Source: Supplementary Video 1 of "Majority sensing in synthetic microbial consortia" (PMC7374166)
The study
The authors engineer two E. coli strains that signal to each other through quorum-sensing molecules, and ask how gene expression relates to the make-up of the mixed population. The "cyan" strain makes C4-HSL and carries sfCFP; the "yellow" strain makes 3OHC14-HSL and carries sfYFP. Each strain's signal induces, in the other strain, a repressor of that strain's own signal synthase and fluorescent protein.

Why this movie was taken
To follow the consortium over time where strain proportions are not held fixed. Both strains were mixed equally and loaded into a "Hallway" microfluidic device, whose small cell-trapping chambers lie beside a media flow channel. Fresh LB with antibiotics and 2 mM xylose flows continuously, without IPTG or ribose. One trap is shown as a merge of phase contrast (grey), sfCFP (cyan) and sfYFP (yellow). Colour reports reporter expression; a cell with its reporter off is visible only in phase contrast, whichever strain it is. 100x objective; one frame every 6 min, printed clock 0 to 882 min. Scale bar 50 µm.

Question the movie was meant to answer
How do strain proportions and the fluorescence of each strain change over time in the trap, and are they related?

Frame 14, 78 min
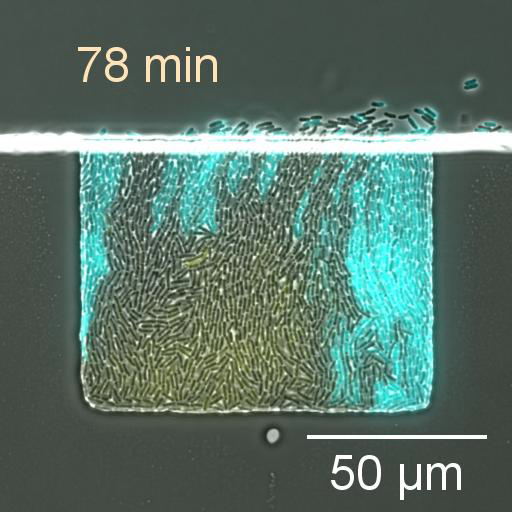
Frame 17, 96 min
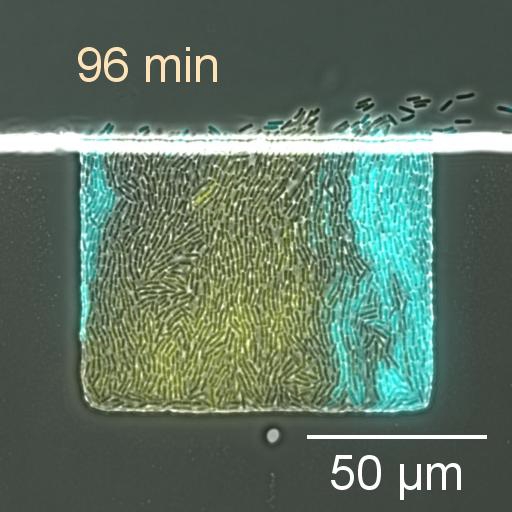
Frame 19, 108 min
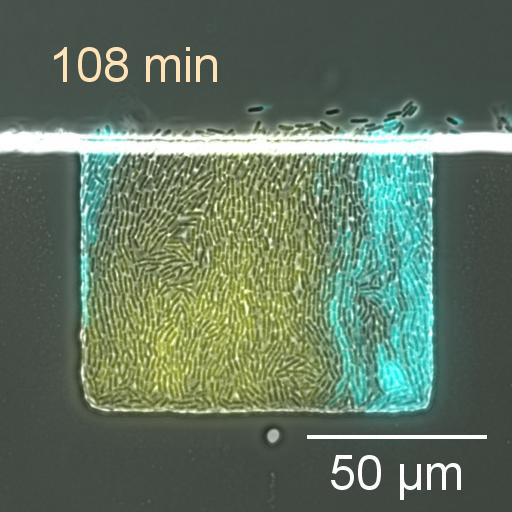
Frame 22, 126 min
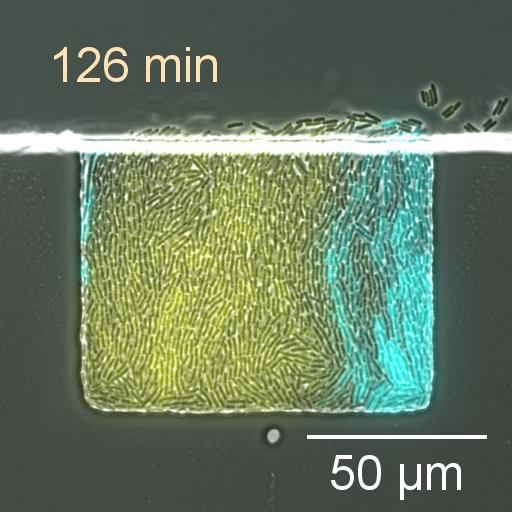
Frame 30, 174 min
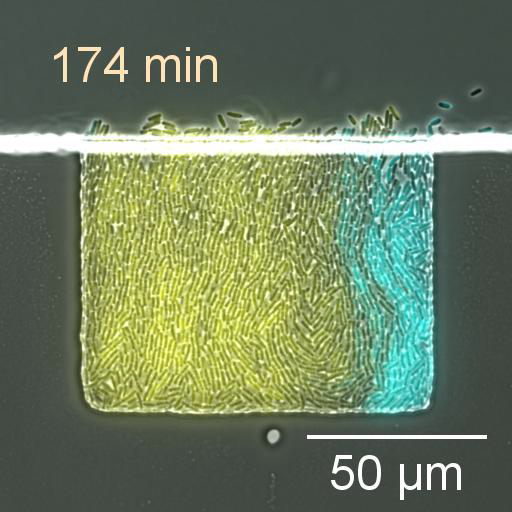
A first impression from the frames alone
A dim sfYFP margin follows the sfCFP border and fills in as the sfCFP strain goes dark. From about 78 to 204 min, sfYFP is weakest beside the sfCFP band and strongest toward the rear and far side of the territory. By 252 min, with sfCFP nearly gone, sfYFP is strong up to the border. The notes favoured lineage history because the signal crosses the trap in about a minute. Fast transit does not abolish a steady gradient when there is a localised source and a sink at the opening. In an idealised trap of this depth (about 72 µm by the scale bar), signal from one side would decay sideways over about 2/pi of the depth, some 45 µm. A C4-HSL gradient could thus shape expression, although the margin seems sharper than that. A steep repression response or lineage history could sharpen it.

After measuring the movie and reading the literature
Yellow cells stay dim beside active cyan neighbours
In 4 of 4 movies of a two-strain bacterial colony, yellow cells within roughly 10 to 20 micrometres or more of a band of active cyan cells were dim, a pattern that fits (but does not prove) a short-reaching repressing signal from the cyan strain.

The tests that would settle the cause could not be run: no synthase-null cyan strain was filmed, C4-HSL was not imaged, lactonase was not varied and ancestry was not tracked. What follows is a confirmed pattern and an inferred cause.

Yellow cells next to an active cyan band are dim. In the main movie, in 9 of 9 sampled frames from 126 to 222 min, yellow 6 µm from cyan is 0.47-0.60 of the level further inside. On the same side, after cyan goes dark, it is 0.84-0.95 in 4 of 4 frames, though the border had to be defined differently. The margin fills in as cyan fades. It is a gradient rather than a narrow rim.

It appears in 4 of 4 majority-wins movies. One small cyan strand inside yellow territory, in one movie, lowers nearby yellow by only 5-27% over 4 usable frames, while the wall bands there cause a far deeper dip. In 2 of 2 minority-wins movies, where the cyan reporter is activated by the yellow strain's C4-HSL, the border is bright. A sign that follows the wiring favours the signal over optics or growth.

So the first reader's C4-HSL gradient is favoured, with a correction. The 45 µm estimate left out AiiA lactonase, which is induced by the xylose in the medium; reporters, synthases and repressors also carry degradation tags. A shorter reach and little inherited dimness are then expected, but that is inference. Measured lengths only partly agree: 14 of 23 margin fits give 6-19 µm, 9 give more, including all 5 from Video 4. In minority-wins, 8 of 8 frames of Video 6 give 8-15 µm but only 2 of 6 of Video 2 fall below 20 µm.

Several results go against a simple gradient. A 30 µm strip of yellow is on beside a broad cyan band in Video 5. One late Video 5 frame keeps a margin though cyan is largely dark, and Video 4 keeps a dark zone; these may be repressed cyan cells, which colour cannot identify (the authors concede this), or history. A cyan-free wall can also look dim late on.

The paper explains switching trap-wide and plots trap averages (Fig. 6); Supplementary Fig. 9 was read as text only. The nearest opened paper, PMC7228966, shows AHL responses falling with distance between chambers. Two related papers could not be opened. This is a new case of a known kind.

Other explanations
1. Lineage history or delayed switch-on as main cause (about 15%). For: cells move in columns, so position and ancestry are confounded, and no lineage was tracked; the lingering margins in Videos 4 and 5 fit it. Against: degradation tags, fill-in, weak halo of the one strand, reversed sign in the other circuit. In Video 2 the bright border is also an advancing front, so history is not excluded there.
2. Dark (repressed) cyan cells counted in the margin (about 8%). Colour cannot identify dark cells; likely for part of Video 4, late Video 3 and possibly Video 5 at 690 min. Does not explain a smooth gradient to 15-20 µm in the main movie.
3. Blur, merge, clipping or wall effects as the whole cause (about 4%); blur is real in the outer 3-5 µm. Against: 4 of 4 dark-cyan control frames in the main movie are sharper and the strand leaves neighbours nearly undimmed. For: late left wall 0.76-0.87 at 10 µm.
4. Faster growth at the border diluting reporter (about 3%). Main movie axial displacement -3.5 px/frame near the border (x=330, 4 accepted matches of 14) against -8 inside (x=150, 12 of 14); Video 5 gave no clean difference and its x=400 column, on the cyan side or edge, was faster (-11). Coarse evidence only.

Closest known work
Nearest opened: PMC7228966. Sender and receiver E. coli in chambers at set separations; receiver reporter falls with distance, and the model ties this to AHL diffusion and degradation. Same: distance-dependent AHL response in microfluidics. Left as new: a repressive margin at a moving strain border inside one packed trap, a weak effect of one small strand, and opposite sign in the opposite circuit.
PMC8489724 (opened): simulated two-strain traps and interfaces; the passages read concern cell length and mechanics and show no dim margin.
PMC7290156 (abstract only): toggle switch in one E. coli strain patterned by an external gradient.
PMC6123784 (abstract only): quorum-sensing coupling across a filter.
Alnahhas 2019 (PMC6754295) and Kim 2019 (PMC6858561), the most relevant same-group papers, were not in the open collection, so prior reporting there cannot be excluded.

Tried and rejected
Single decay length: fits unstable (14 of 23 frames 6-19 µm, 9 at 23 µm or more, up to 163), so only a range is given. The left wall as a clean blur control: good at 150-222 min, not later. Displacement tracking near the rear wall locked onto the static wall and was used only away from it. Lineage tracking not attempted at 6 min per frame. A far-field reference for the strand had too few pixels, and frame 45 had no usable strand pixels. Video 5 first seemed to lack the margin in downsized views; full-size frames and profiles showed it.

